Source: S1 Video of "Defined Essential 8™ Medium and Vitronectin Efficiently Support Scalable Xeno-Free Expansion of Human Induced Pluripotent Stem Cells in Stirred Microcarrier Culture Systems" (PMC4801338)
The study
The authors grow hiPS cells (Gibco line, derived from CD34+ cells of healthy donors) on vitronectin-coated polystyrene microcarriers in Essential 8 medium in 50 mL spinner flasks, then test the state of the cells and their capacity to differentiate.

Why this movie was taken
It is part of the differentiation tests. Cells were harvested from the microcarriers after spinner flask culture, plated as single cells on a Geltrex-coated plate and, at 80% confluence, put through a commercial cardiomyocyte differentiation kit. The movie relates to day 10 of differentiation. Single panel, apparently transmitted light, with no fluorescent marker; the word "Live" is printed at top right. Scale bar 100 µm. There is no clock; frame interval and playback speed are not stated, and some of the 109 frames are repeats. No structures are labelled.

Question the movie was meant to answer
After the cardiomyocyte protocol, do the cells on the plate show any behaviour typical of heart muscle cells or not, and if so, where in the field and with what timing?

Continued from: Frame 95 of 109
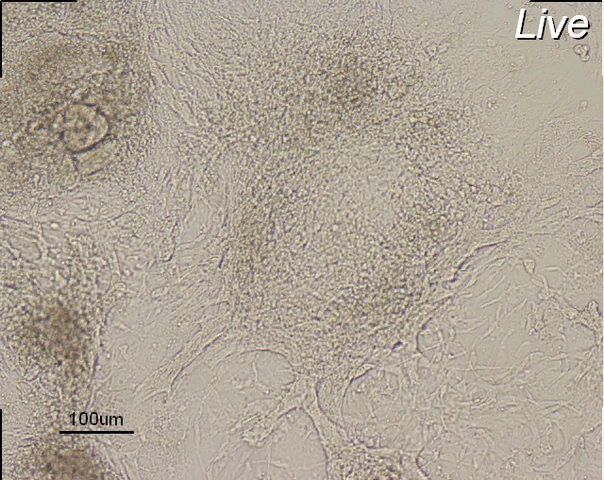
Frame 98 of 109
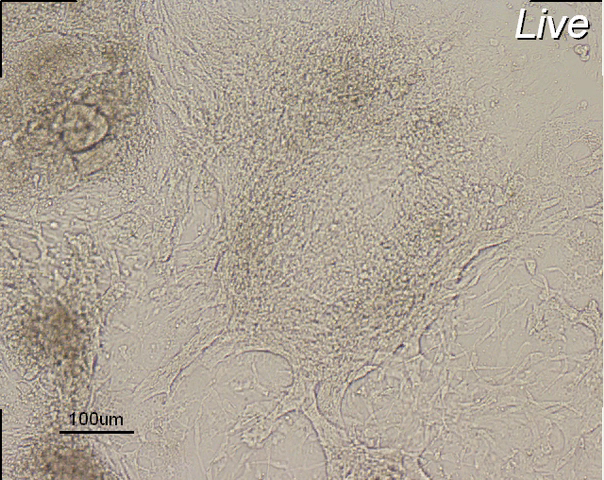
The plaque relaxes from its eleventh contraction, completing another cycle. It stays shortened at first, then its left margin slips about 7 µm outward in the last frame step, while the tethered cell beyond the opposite flank moves 1–2 µm away. The rounded body in the neighbouring mound stays put. The coupled cells, most likely cardiomyocytes, have probably repolarised and cleared their calcium, so myosin lets go and elastic recoil separates the flanks.

The lower cord regains its sharp, dark outline as the plaque lengthens. Its blurring during shortening therefore reverses with the beat, as expected if this edge thickens or tilts when the neighbouring flank pulls and flattens again on release. This makes a chance focus change less likely, though it does not show whether the cord itself contracts.

The dense mound stays relaxed throughout and does not twitch as the plaque lets go, unlike in the two previous releases. The same thing happened at the end of the previous run, so the mound's extra beat drops out at this point of the burst. Beats nine to eleven each end in recovery near the resting length, so this run of short spacing leaves little residual shortening.

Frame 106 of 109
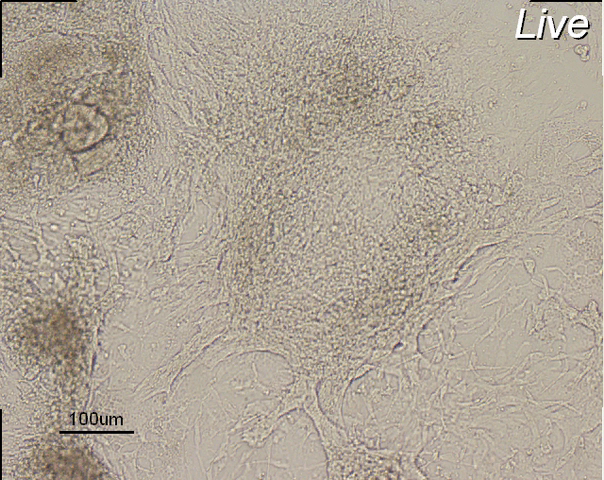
The plaque rests for most of this interval and then fires a twelfth contraction. Its upper part and left margin keep their relaxed position until the last step, when the left margin jumps about 5 µm inward; the lower edge already shows as shortened two frames sooner, but those images are split across their height and cannot show a true order. The tethered cell beyond the opposite flank moves 1–2 µm toward the plaque, and the lower cord again loses its sharp outline. The coupled cells, probably cardiomyocytes, have reached threshold together after a wait of roughly 12 frames, between the short spacing and the longest pauses. That suggests variable pacemaking rather than simply two fixed intervals.

The dense mound shares this rest and this restart. It is still through the quiet stretch, then its core darkens and the granular tissue around it draws in by about 4 µm. Passive drag would pull it toward the plaque instead, but its plaque-facing side moves away from the plaque. A third pause ended by both tissues together makes chance coincidence unlikely, so electrical linkage or a common pacemaker is probable, though the movie cannot say which tissue fires first.

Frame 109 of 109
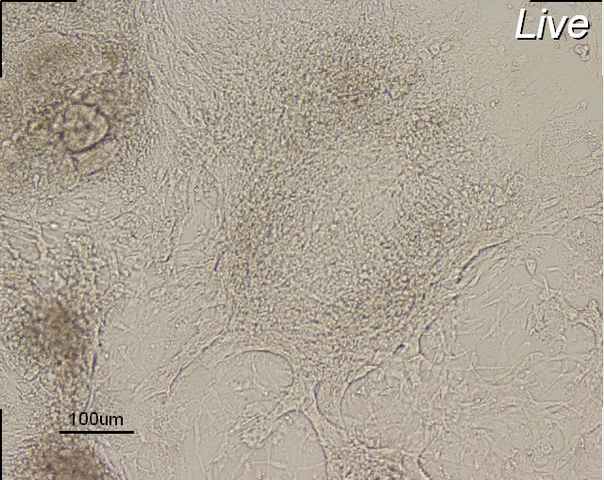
The plaque finishes shortening in its twelfth contraction and then relaxes as the movie ends. Its left margin draws in another micrometre or two, then slips about 6 µm outward in the last step, while the tethered cell beyond the opposite flank moves 1–2 µm away. The lower cord sharpens again and the granular band loosens into streaks. Calcium has probably been cleared and myosin released, letting elastic surroundings stretch the tissue back.

The dense mound loosens more gradually and still keeps about a third of its shortening at the end, so it may have fired more than once here.

Over the movie, the plaque shows twelve local, reversible twitches in short-spaced runs and longer rests. The dense mound twitches on its own, often about twice per plaque beat, yet rests and restarts with it. The mound with the rounded body stays still and the sparse cells are only tugged. Two groups of spontaneously beating cardiomyocytes, loosely linked, are the best explanation, though their identity still needs markers and the true rate remains unknown.

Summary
A broad plaque of day-10 cells behaves as one contractile unit, most likely coupled cardiomyocytes, and beats twelve times. It is shortened at frames 9, 14, 21, 25, 44, 50, 56, 64, 80, 88, 95 and 106, and back near rest at 12, 18, 29, 47, 53, 60, 68, 85, 92, 98 and 109; between 21 and 25 it is seen to relax only partly, across a frozen stretch. Each time its left margin moves 6–8 µm inward and the cord on the opposite flank 5–7 µm the other way, around a nearly still midpoint near the pale interior, while a cell tethered beyond is tugged 1–2 µm.

A second tissue beats too. The dense mound below the one with the rounded body draws its surroundings 3–5 µm toward a darkening core, often about twice per plaque beat, and is usually relaxed when the plaque is shortest (frames 15, 21, 88, 95).

In hiPS cardiomyocytes, calcium transients need both L-type calcium entry and store release (PMC3069979). Sarcomere shortening, spread by gap junctions, and elastic recoil of the cords would then explain the twitch. Plaque onsets are about 5–8 frames apart in runs, with longer rests before frames 44, 80 and 106.

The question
Yes: cells on the plate show repeated, spontaneous contraction typical of heart muscle. The movie answers this clearly for behaviour and place, but only partly for timing. The beating tissues are the broad central plaque and the smaller dense mound. Frames 21 and 88 show the plaque shortened in nearly the same shape, against relaxed frames 1, 61 and 79; frames 20, 63 and 83 show the mound drawn in. The mound with the rounded body stays still, which excludes stage drift, and the sparse cells are only tugged. Contractions come in runs with pauses. The pauses are real, since later repeats fall about every third frame in runs and rests alike, but without a frame interval no rate can be given. Cardiac identity rests on behaviour alone, and one field cannot show differentiation efficiency.

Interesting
1. The dense mound and the plaque keep different beats, about two to one where best sampled (frames 9–21 and 82–95), yet fall silent and restart together. The mound's plaque-facing side moves away from the plaque, so it contracts itself. The plaque may follow every second impulse because its cells recover more slowly. Confidence is high that the mound beats, moderate for the ratio, since sampling is coarse, and low for the cause. Fast calcium imaging of both, before and after cutting the tissue between them, would tell. A third mound at the edge of the field shifts by about 2 µm in a similar rhythm.

2. Runs of beats alternate with rests in both tissues (frames 29–43, 68–79 and 98–103). Immature pacemaking, or sodium-pump hyperpolarisation after a run, could cause this. The pauses are secure, their cause is not. Timestamped voltage imaging with pacemaker-current or pump inhibitors would test it.

3. In beats caught partway (frames 48, 63, 86 and 93), the flank with the cord is ahead of the left margin, and it is also the last to let go (frames 60, 83 and 90). The impulse may enter there and the cells stay active longer, or the left flank may simply be slacker. The order is repeatable, the cause unknown. Voltage mapping would separate conduction from mechanics.

